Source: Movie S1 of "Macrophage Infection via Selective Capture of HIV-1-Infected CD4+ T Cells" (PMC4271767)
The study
The authors mix human monocyte-derived macrophages (MDMs) with HIV-1-infected CD4+ T cells and use live imaging, imaging flow cytometry, qPCR and infection assays to ask how the two cell types interact and whether virus can pass between them.

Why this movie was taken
It is part of the first, descriptive live-cell experiments. MDMs were cocultured with Jurkat-Tat-CCR5 T cells that had been exposed to HIV-1 NL4.3-GFP, a CXCR4-using (X4) virus carrying a GFP reporter. Green (GFP) marks infected T cells; only a fraction of the T cells were infected (the methods aim for more than 15% GFP-positive at 2 days), so non-green T cells may also be present. MDMs carry no added label and are seen in the grey transmitted-light image. Single panel, green overlaid on grey. The printed clock (hh:mm:ss) runs from 00:00:00 to about 01:21:00. Scale bar 10 µm, as given for the stills of this movie in the paper.

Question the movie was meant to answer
How do macrophages and T cells behave towards each other when mixed, and does this differ between green and non-green T cells?

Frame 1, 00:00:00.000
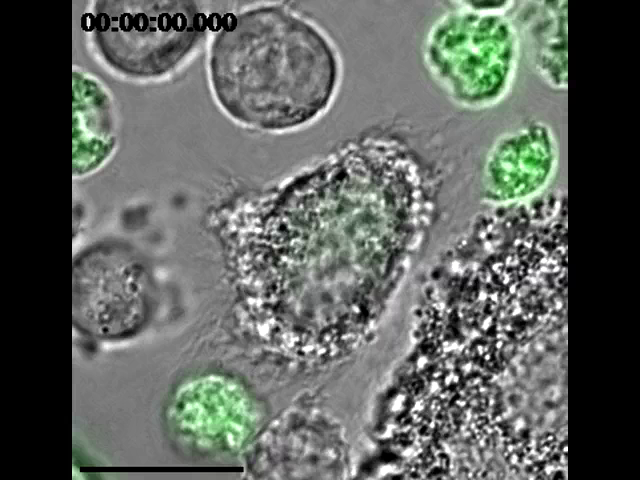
Two human cell types share this dish: adherent macrophages (MDMs), which probe their surroundings with thin membrane sheets and engulf dying cells and particles, and Jurkat CD4+ T cells, some of them making HIV-1. Because GFP is encoded by the virus, it reports viral gene expression in a T cell; a non-green cell may be uninfected or not yet expressing. The experiment asks whether macrophages treat these two groups differently. Capture of an infected cell could destroy virus or bring it into the macrophage.

At the start, a granule-packed macrophage sits centrally with a thin, ruffled skirt spread around it, and part of a larger one lies beside it. Several GFP-positive T cells surround them, one touching the larger macrophage's edge, but touching is not yet capture. Two smooth, round non-green T cells look intact. A third non-green cell, at the left, has dark internal granules and blurred clumps beside it, which could be its own blebs or free debris. A fourth, rough-surfaced non-green cell lies against the infected cell just below the central macrophage. The GFP-positive cells look smaller than the intact non-green ones, perhaps from viral damage, though focus could contribute.

The central macrophage already contains weak, diffuse GFP signal, adding up to roughly a third of that in one infected T cell. It may hold T-cell material taken up before filming, but autofluorescence or a T cell out of focus could explain it. New infection is less likely, since X4 virus generally infects macrophages poorly.

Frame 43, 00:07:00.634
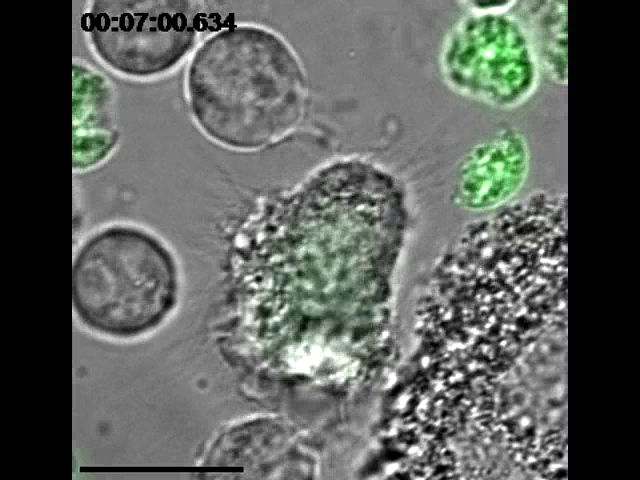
The central macrophage has made contact with an infected T cell and is probably drawing it against its surface. The GFP-positive cell below it closed the gap over about four minutes, blurring as it rose out of focus, while the macrophage's granular edge bulged toward it. It then seems to lie over the macrophage's lower end as a bright, refractile patch. The loss of sharp GFP there probably reflects the cell leaving the focal plane, rather than digestion within two minutes. Uptake is not yet shown: the cell may be tethered on top, held by actin-driven membrane folds, which now ruffle at this end as the opposite end draws in and becomes a smooth dome. The macrophage's GFP haze nearly doubled between 4 and 7 minutes, just as the T cell's own signal vanished, so part of it could come from this cell overhead. The haze had already begun to rise before contact, however, so older cargo coming into focus may contribute.

The rough non-green cell, which this infected T cell passed on its way in, stayed outside. A smooth non-green T cell has put out thin, branched protrusions toward the macrophage, but also remains outside and intact.

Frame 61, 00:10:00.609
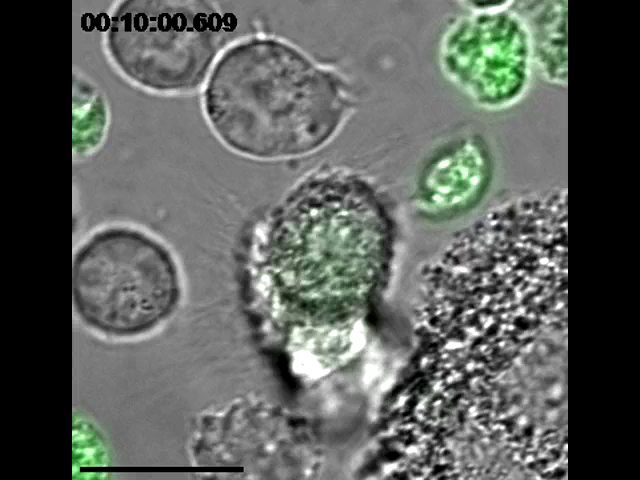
The central macrophage is pulling in its spread edge and heaping into a taller body, probably by actomyosin contraction. Its skirt has withdrawn, leaving fine fibres on the dish that are probably retraction fibres, and a neck now separates the GFP-hazed body from the refractile lower patch. That patch carries faint GFP, consistent with the infected T cell I placed there, but a lifted, folded macrophage edge would look similar. Blurred material reaching toward the larger macrophage lies above focus, so engulfment remains unproven. The haze in the main body persists.

A second GFP-positive T cell has slid about 2–3 µm from beside the larger macrophage toward the central one, late in the interval; it may be crawling or pulled by fine processes. The upper non-green T cell has re-formed its protrusions pointing past the macrophage, so its earlier reach looks like general probing. The rough non-green cell below the macrophage smoothed briefly at 7–8 minutes and then became beaded at its edge again, so its surface keeps ruffling or blebbing. No non-green cell has been captured.

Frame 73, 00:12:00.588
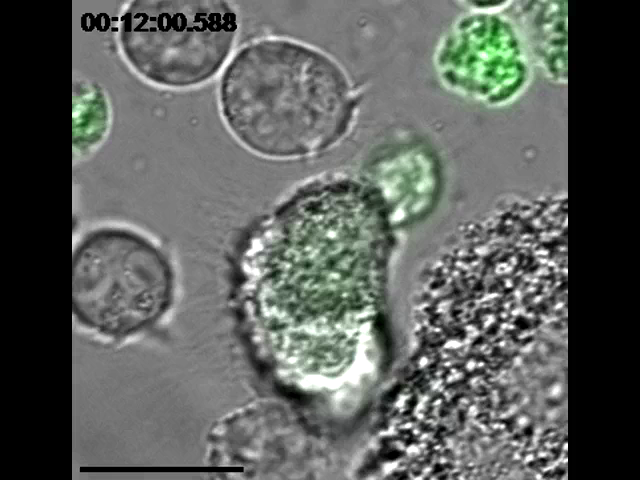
The central macrophage has now made contact with a second infected T cell, which it is probably drawing onto its surface. This GFP-positive cell travelled roughly 3 µm at a steady 1.5 µm or so per minute, and now overlaps the macrophage's upper shoulder. The macrophage barely extended to meet it, and the T cell rounded and blurred rather than showing a clear leading edge. That favours pulling by fine macrophage processes, although crawling remains possible. Its dimmer, softer GFP probably means it is rising out of focus, as the first cell did, rather than being degraded.

At the lower end, the neck has disappeared: the faintly GFP-positive patch has become a rounded lobe continuous with the body, bordered by a thick refractile rim. This could be membrane closing around the first T cell, or simply the macrophage's own edge refilling, so internalisation is still unproven.

The rough non-green cell lies against this end, yet remains outside. The upper non-green T cell keeps remodelling its protrusions close by without being drawn in.

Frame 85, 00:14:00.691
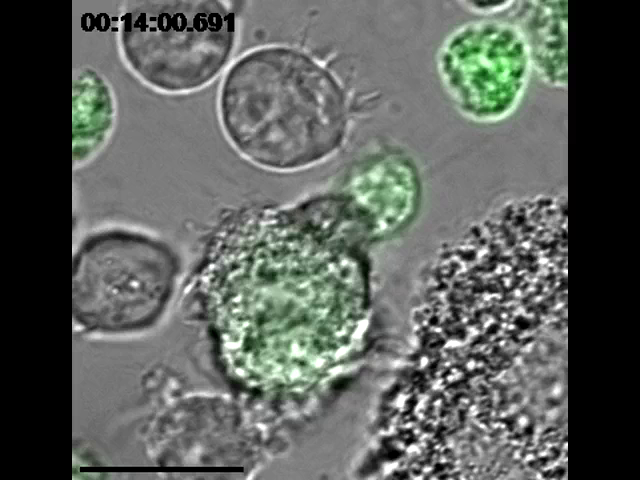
The central macrophage is holding the second infected T cell through a firm attachment while it reshapes its own body. In the first minute the lower lobe merged into one oval body. In the second, the thick refractile rim broke up, ruffles and fine processes formed around the edge, and the body drew away from the T cell, leaving a granule-poor neck between them. The T cell followed by about 1–2 µm, so the contact probably bears load, through adhesion receptors backed by macrophage actin. Its GFP is sharper again, supporting focus rather than degradation as the cause of the earlier dimming. It is still outside.

The GFP haze brightened by about half in these two minutes and now reaches the macrophage's lower end, with no separate outline of the first T cell. That fits the first cell being drawn into the macrophage's focal plane, and so favours uptake, but a cell lying just above would also do this.

The rough non-green cell, now with bleb-like vesicles, has slid about 4 µm sideways along the macrophage's lower end. The left one has become angular as ruffles near it, so proximity alone has not led to capture.

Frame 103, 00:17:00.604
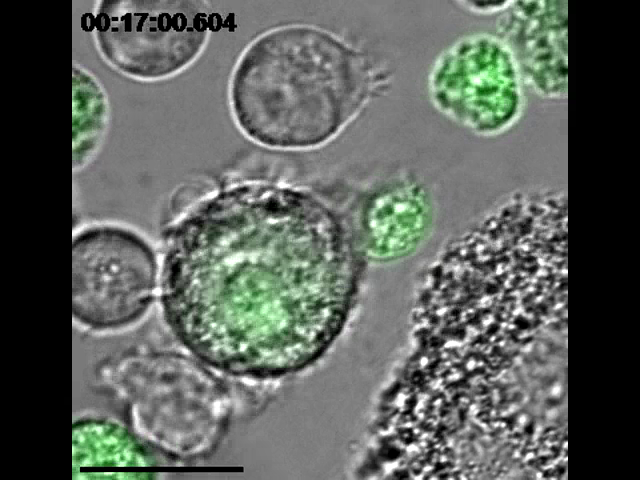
The central macrophage has probably taken in the first infected T cell. Its diffuse GFP haze has gathered over about two minutes into a rounded, brighter body roughly 4 µm wide, about the size of the infected T cell still outside, with macrophage granules on every side. That fits an intact cell in a phagosome coming into focus as the macrophage rounds up. A cell lying above or below could look similar, and the GFP already present at the start leaves its origin uncertain.

The second infected T cell remains attached but outside. The neck has shortened, bringing it against the macrophage's flank, with its GFP still bright. Thin membrane folds pushed out at the lower end, then largely subsided as new ones formed at the top, so the macrophage keeps probing.

The left non-green T cell made broad contact with the macrophage, then rounded up and pulled back, leaving a thin bright link. The rough one also touched again without entry. Contact alone is still not producing capture.

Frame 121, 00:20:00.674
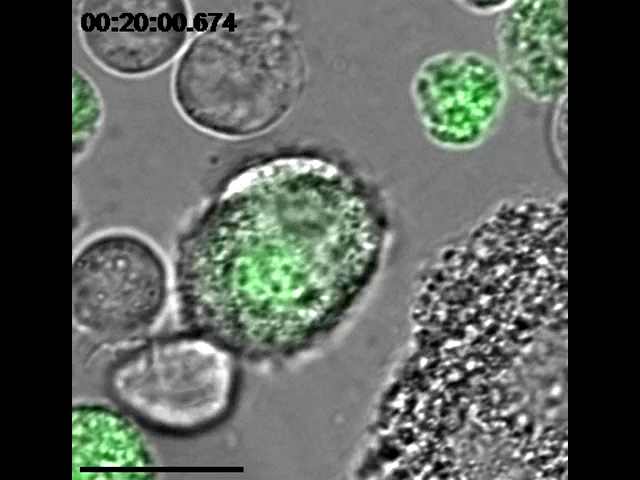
The central macrophage has probably engulfed the second infected T cell, taking about two minutes once its membrane advanced. It first threw thick, ruffled folds around the attached T cell, whose GFP dimmed and whose outline became distorted. A minute later no separate T cell remained, only ruffles and a pointed edge at that site. These then smoothed away as the body shifted about 2 µm that way. This fits an actin-driven phagocytic cup closing and its folds being withdrawn. The macrophage's own GFP rose by about a quarter in the minute the T cell vanished, so that the sum of the two stayed nearly constant. That argues against the T cell simply having been lifted above focus or lost, though a cell lying on the macrophage is not excluded.

The compact internal GFP body sharpened and brightened while the second T cell was still outside, so it is a separate source, which strengthens the case for an earlier uptake. The new signal appears as a weaker haze on the capture side rather than a second distinct body; the granule-poor area there could be a vacuole holding the T cell, or the macrophage's nucleus.

The rough non-green cell has become smooth-edged and refractile against the macrophage, yet stays outside, as does the left one. The upper one has moved away.

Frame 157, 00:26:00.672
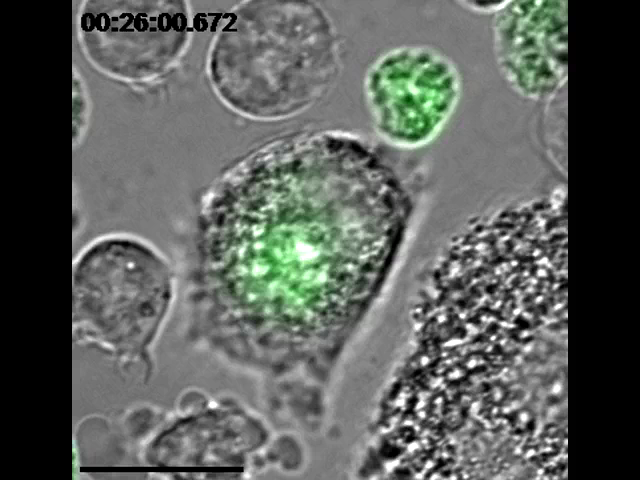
The central macrophage is holding its engulfed GFP-positive cargo while it spreads again. The bright internal GFP body became broader by about 22–23 minutes and then stayed a single, granular mass that travelled with the cell, with weaker haze still on the side where the second T cell vanished. Total GFP in the macrophage did not rise as the mass broadened, so this is probably cargo shifting, overlapping or coming into focus rather than new uptake. It then faded by only about a tenth, in step with a free infected T cell outside, which strengthens the case for internalised T-cell material and argues against rapid GFP loss. The second T cell could be overlapping the mass, but no second body is resolvable.

From about 23 minutes the macrophage pushed a thin, granule-poor veil out at its lower end, which drew into a ragged tail, probably as actin-driven spreading resumed after uptake.

A third infected T cell moved about 3 µm closer, mostly in the first three minutes, and now tapers toward the macrophage's upper edge, perhaps tethered there.

The refractile non-green cell crumpled against the macrophage, then was gone from that site within a minute. A heavily blebbing, probably dying cell just beyond is likely the same cell, released, though its path was not followed continuously. The other non-green cells remain outside.

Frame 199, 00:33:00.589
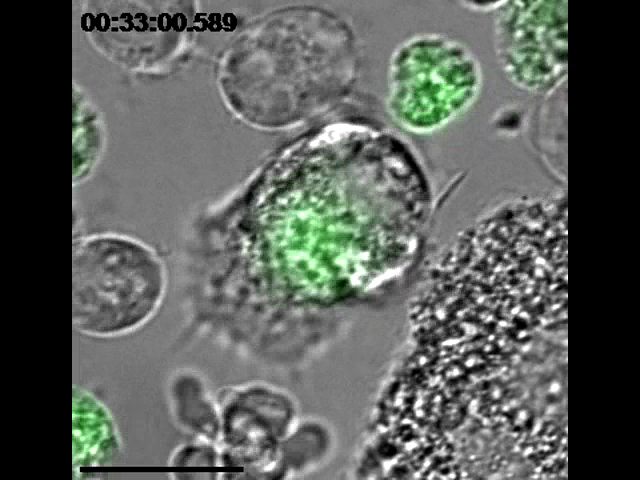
The central macrophage is holding its T-cell cargo in a thick, rounded body while spreading a thin skirt from one side. It withdrew its ragged tail by 28 minutes. Over the next minute or so, the body rounded up and the skirt stood out as a broad, flat fan, a division probably set by actomyosin tension in the body and adhesion beneath the skirt. Ruffles on the flank facing the larger macrophage flared at 28 minutes and soon subsided, so probing continues after uptake. The GFP mass moved with the body, still broad and granular, showing no clear loss of signal.

The third infected T cell lost its taper within a minute and then stayed close above the macrophage's upper edge, mostly within about 1 µm, without a lasting attachment or any folds around it. Being infected and near the macrophage has not been enough to start a cup here.

The upper non-green T cell touched the macrophage and briefly reached toward that infected cell at 28 minutes, then stayed close against the macrophage without entry. The left one extended a short process and withdrew it. The blebbing cell is breaking into large lobes nearby but has not been engulfed, so visible dying has not been enough either.

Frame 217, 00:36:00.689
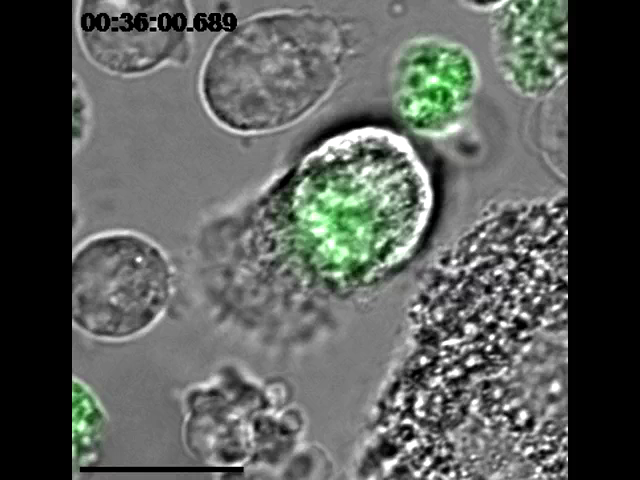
The central macrophage is probing the third infected T cell again while its body contracts into a taller, rounder dome. Within the first minute a blurred fold or process, probably from the macrophage and above focus, bridged the gap to this GFP-positive cell. By 35 minutes the macrophage's shoulder had bulged against it. The T cell's centre barely moved, so the macrophage made the approach, but a minute later the T cell was still whole, bright and outside. A dark fragment beside it moved about 3 µm toward the contact, perhaps dragged by the same process.

The macrophage body narrowed by roughly 2 µm and gained a thick refractile rim, as expected if cortical actomyosin tension pulled it up, while its skirt stayed attached. The GFP mass moved with the body and stayed bright, again showing no clear loss.

The upper non-green T cell reached protrusions toward the infected cell, then drew away from the macrophage. The dying cell's large lobes gave way to a cluster of smaller blebs, still not engulfed.

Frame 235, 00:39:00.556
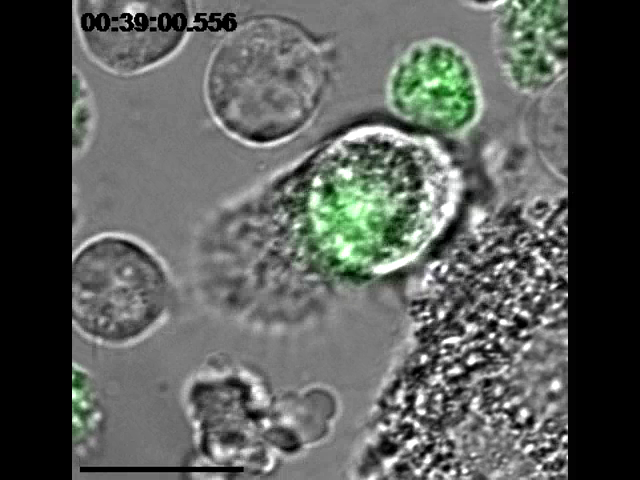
The central macrophage is pushing its body toward the larger macrophage, and the surfaces between the two have become very active without capturing another infected T cell. A thin veil stood out from the larger macrophage's edge by 37 minutes. By 38 minutes, thick ruffles and fine processes filled the gap, fitting a burst of actin polymerisation, though which cell made them is unclear. A minute later they had mostly subsided and the central body bulged about 1.5–2 µm that way. The dark fragment lay in this gap and may have been swept up, but its fate cannot be followed.

The third infected T cell tapered toward the macrophage's shoulder and stayed there, bright and outside. This suggests adhesion or a light tether, but no cup has formed around it. The internal GFP mass moved with the body, undiminished.

The upper non-green T cell rounded up, keeping a small tuft of protrusions. The dying cell again carries large, pale blebs and remains unengulfed.

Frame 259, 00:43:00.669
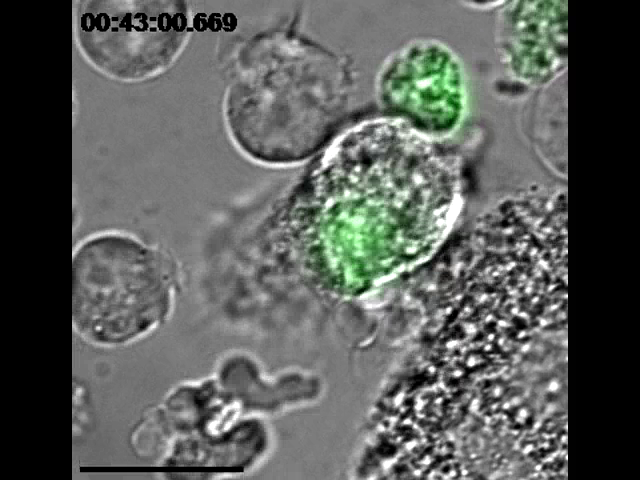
The central macrophage is pressing into the third infected T cell, giving the closest contact between them so far and possibly the start of another capture. For two minutes its body mainly pushed and ruffled against the larger macrophage. Between 41 and 43 minutes it lengthened toward the T cell, and its shoulder moulded around that cell's underside. The T cell shifted only about 0.5 µm and remains whole, bright and outside, so the macrophage again made most of the approach, probably by actin-driven protrusion; no closed cup is visible.

The internal GFP mass shifted about 1.3 µm toward the opposite end, suggesting that cargo is displaced as the cytoplasm flows forward. It became only slightly more compact and shows no clear loss.

The upper non-green T cell moved against the macrophage's flank, yet its spike points away and nothing surrounds it. The dying cell extended a long lobe, still unengulfed. A similar dark fragment now lies free beyond the T cell, which weakens my suggestion that it was swept up.

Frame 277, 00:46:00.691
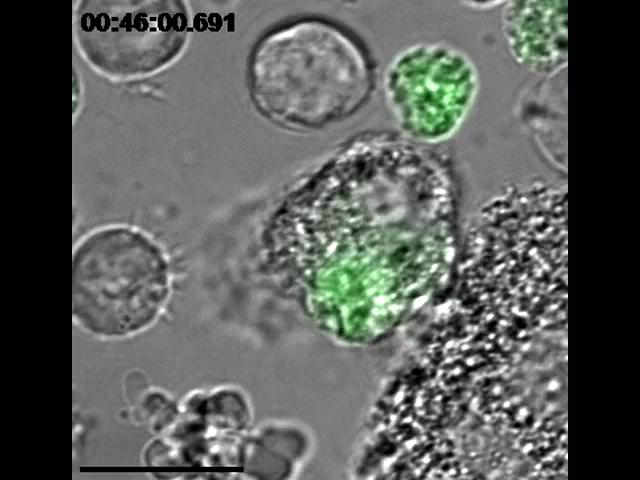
The central macrophage has backed off from the third infected T cell instead of capturing it. From 43 to 46 minutes its lower end advanced about 2.5–3 µm along the larger macrophage while its upper edge withdrew by about 1 µm. The T cell barely moved, and the moulded contact shrank to the T cell's blunt tip. It is still whole and bright, so the pressing I flagged as a possible capture was reversible; perhaps too few receptors engaged to drive a cup around it.

The macrophage's thick rim thinned as its body broadened, consistent with relaxing cortical tension and flattening. A granule-poor area with dark spots emerged in its upper half, probably the nucleus, though a vacuole remains possible. The GFP cargo moved about 3 µm with the advancing end, keeping its size and brightness, with only faint haze beside it.

The upper non-green T cell moved away, sent spikes toward the macrophage at 45 minutes, then became smooth and round. The left one grew fine protrusions. The dying cell withdrew its long lobe and blebbed again, still unengulfed.

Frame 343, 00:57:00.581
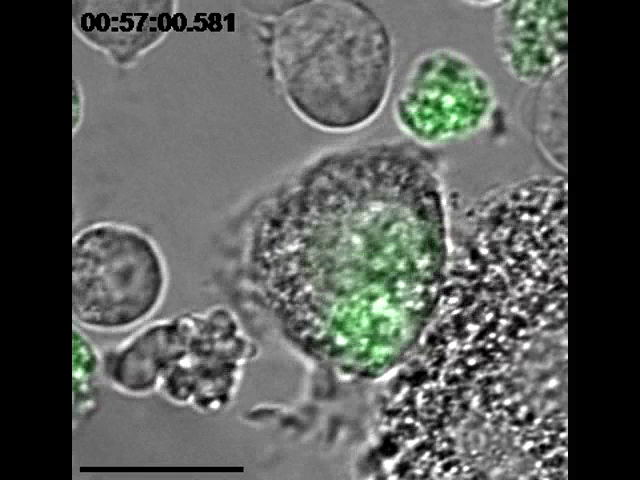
The central macrophage now seems to hold two separate GFP-positive bodies, the best sign so far that it took in both infected T cells. Weak GFP showed again above the bright cargo by 48–49 minutes, ran along the flank by 55, and by 57 filled a dimmer, rounded region of T-cell size. That region lies close to the granule-poor area I called probably the nucleus, so a vacuole holding the second T cell now looks as likely. The macrophage's total GFP stayed nearly level meanwhile, so cargo is being rearranged or refocused rather than added. GFP spreading from the first cargo, or haze over the nucleus, remains possible as the cell flattens.

A refractile fold against the larger macrophage flared at 47–49 minutes and subsided. From 51 the lower end pushed out a small loop that grew into a veil, then a ragged stalk.

The third infected T cell lifted off at 48 minutes, touched the macrophage again at 49–52, and had lost contact by 53, ending close by, whole and bright. The upper non-green T cell touched the macrophage's edge at 54 and left intact. The dying cell moved about 5 µm, to near the macrophage's skirt, still blebbing and unengulfed; the other non-green T cells also remain outside.

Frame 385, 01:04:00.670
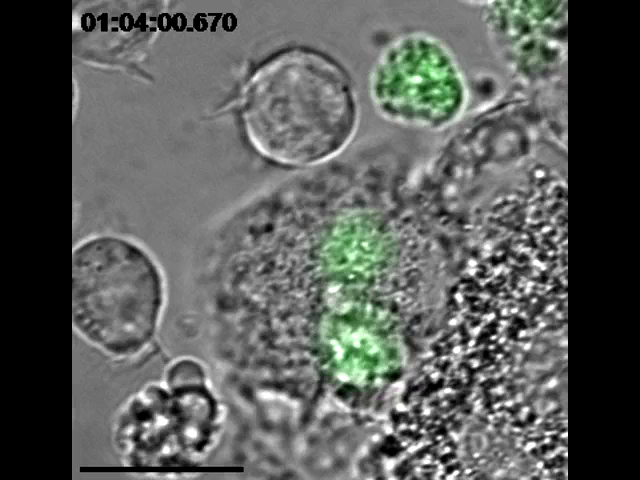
The central macrophage is flattening, and its GFP signal now resolves into two separate bodies, making two engulfed T cells the best reading. At 58 minutes a thin boundary marked off the bright cargo; by 60 a bright cleft divided it from the upper haze, which then condensed from about 7 µm wide to a rounded 4–5 µm body. Together the two bodies carry about as much GFP as the first two T cells did outside, once the fading seen in a free infected cell is allowed for. Thinning cytoplasm probably brought two phagosomes into one focal plane, although one fragmented cell, or cargo present before filming, remains possible. If the reporter is EGFP, which dims in acid (pKa 5.9) [PMC4207750], persistent signal hints that neither is strongly acidified. A granule-poor area beside the upper body may be the nucleus.

The macrophage's thick rim faded as its body broadened. At the lower end the ragged stalk became looping ruffles, then a wide veil; from 62 minutes another ruffled fold grew between the macrophages toward the third infected T cell, which stayed free. The upper non-green T cell moved about 3 µm to the macrophage's edge without entry. The dying cell rounded up beside the skirt, still unengulfed.

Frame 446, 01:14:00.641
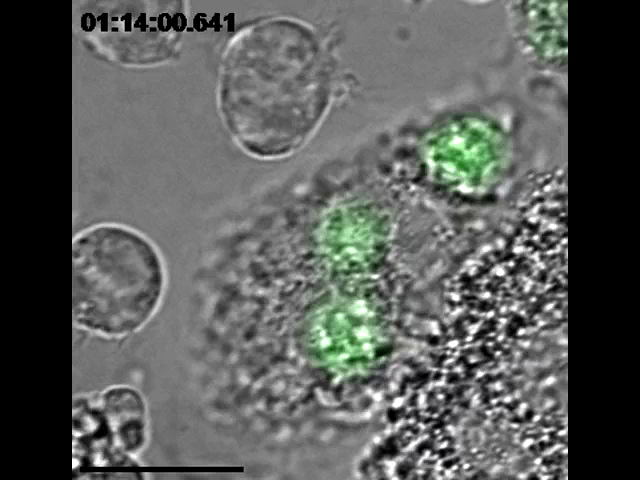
The central macrophage has probably engulfed the third infected T cell, in the clearest capture yet because that cell stayed bright and in focus. The macrophage's ruffled fold met it by 65 minutes, and the T cell then moved about 2 µm inward by 67. At 69 minutes a thin veil arched around its far side; by 70 folds closely surrounded it, and by 72 they had tightened into a refractile rim. These fit an actin-driven phagocytic cup. By 74 the folds had largely subsided and the T cell had rounded up within the macrophage's spreading outline. Full membrane closure cannot be proven here, and the larger macrophage may have contributed membrane.

Earlier failed contacts therefore delayed capture rather than marking this cell as spared. The two older GFP bodies remain separate, with no sustained signal loss. The upper non-green T cell touched the infected cell and later reached the veil, yet withdrew intact. The left non-green cell and the dying cell also remain outside.

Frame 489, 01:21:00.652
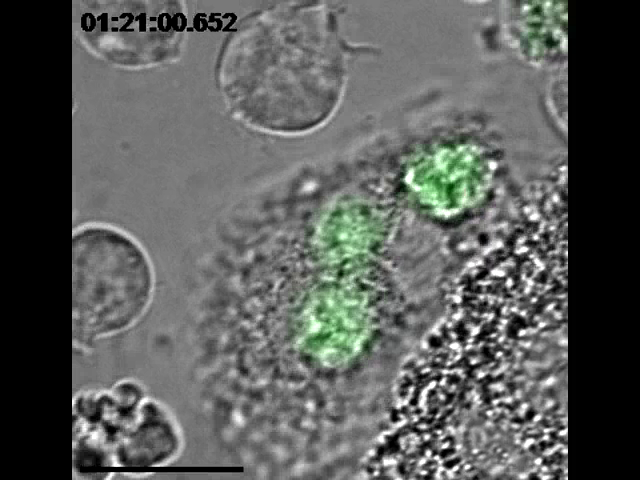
The central macrophage is carrying its third infected T cell deeper while flattening around all three GFP-positive bodies. This T cell moved another 1.5–2 µm inward, and macrophage granules now border most of it, including its outer side. That strengthens the case for engulfment, though a cell lying over the macrophage could look similar. Its GFP stays bright and its outline round, suggesting whole-cell uptake.

Ruffles at the lower end flared at 76 minutes, then sank into a thin, spread margin by 79. The oldest bright cargo became softer and more even from 77, with one bright crescent. Flattening or focus could explain this; early breakdown is possible, but GFP persists.

The upper non-green T cell neared the macrophage's edge again, then withdrew about 1.5 µm. The left one extended and retracted a process, and the dying cell's lobes rearranged near the skirt.

Overall, the movie suggests selective capture of infected T cells, but one macrophage cannot establish a preference, and internalised GFP does not show that the macrophage is infected.

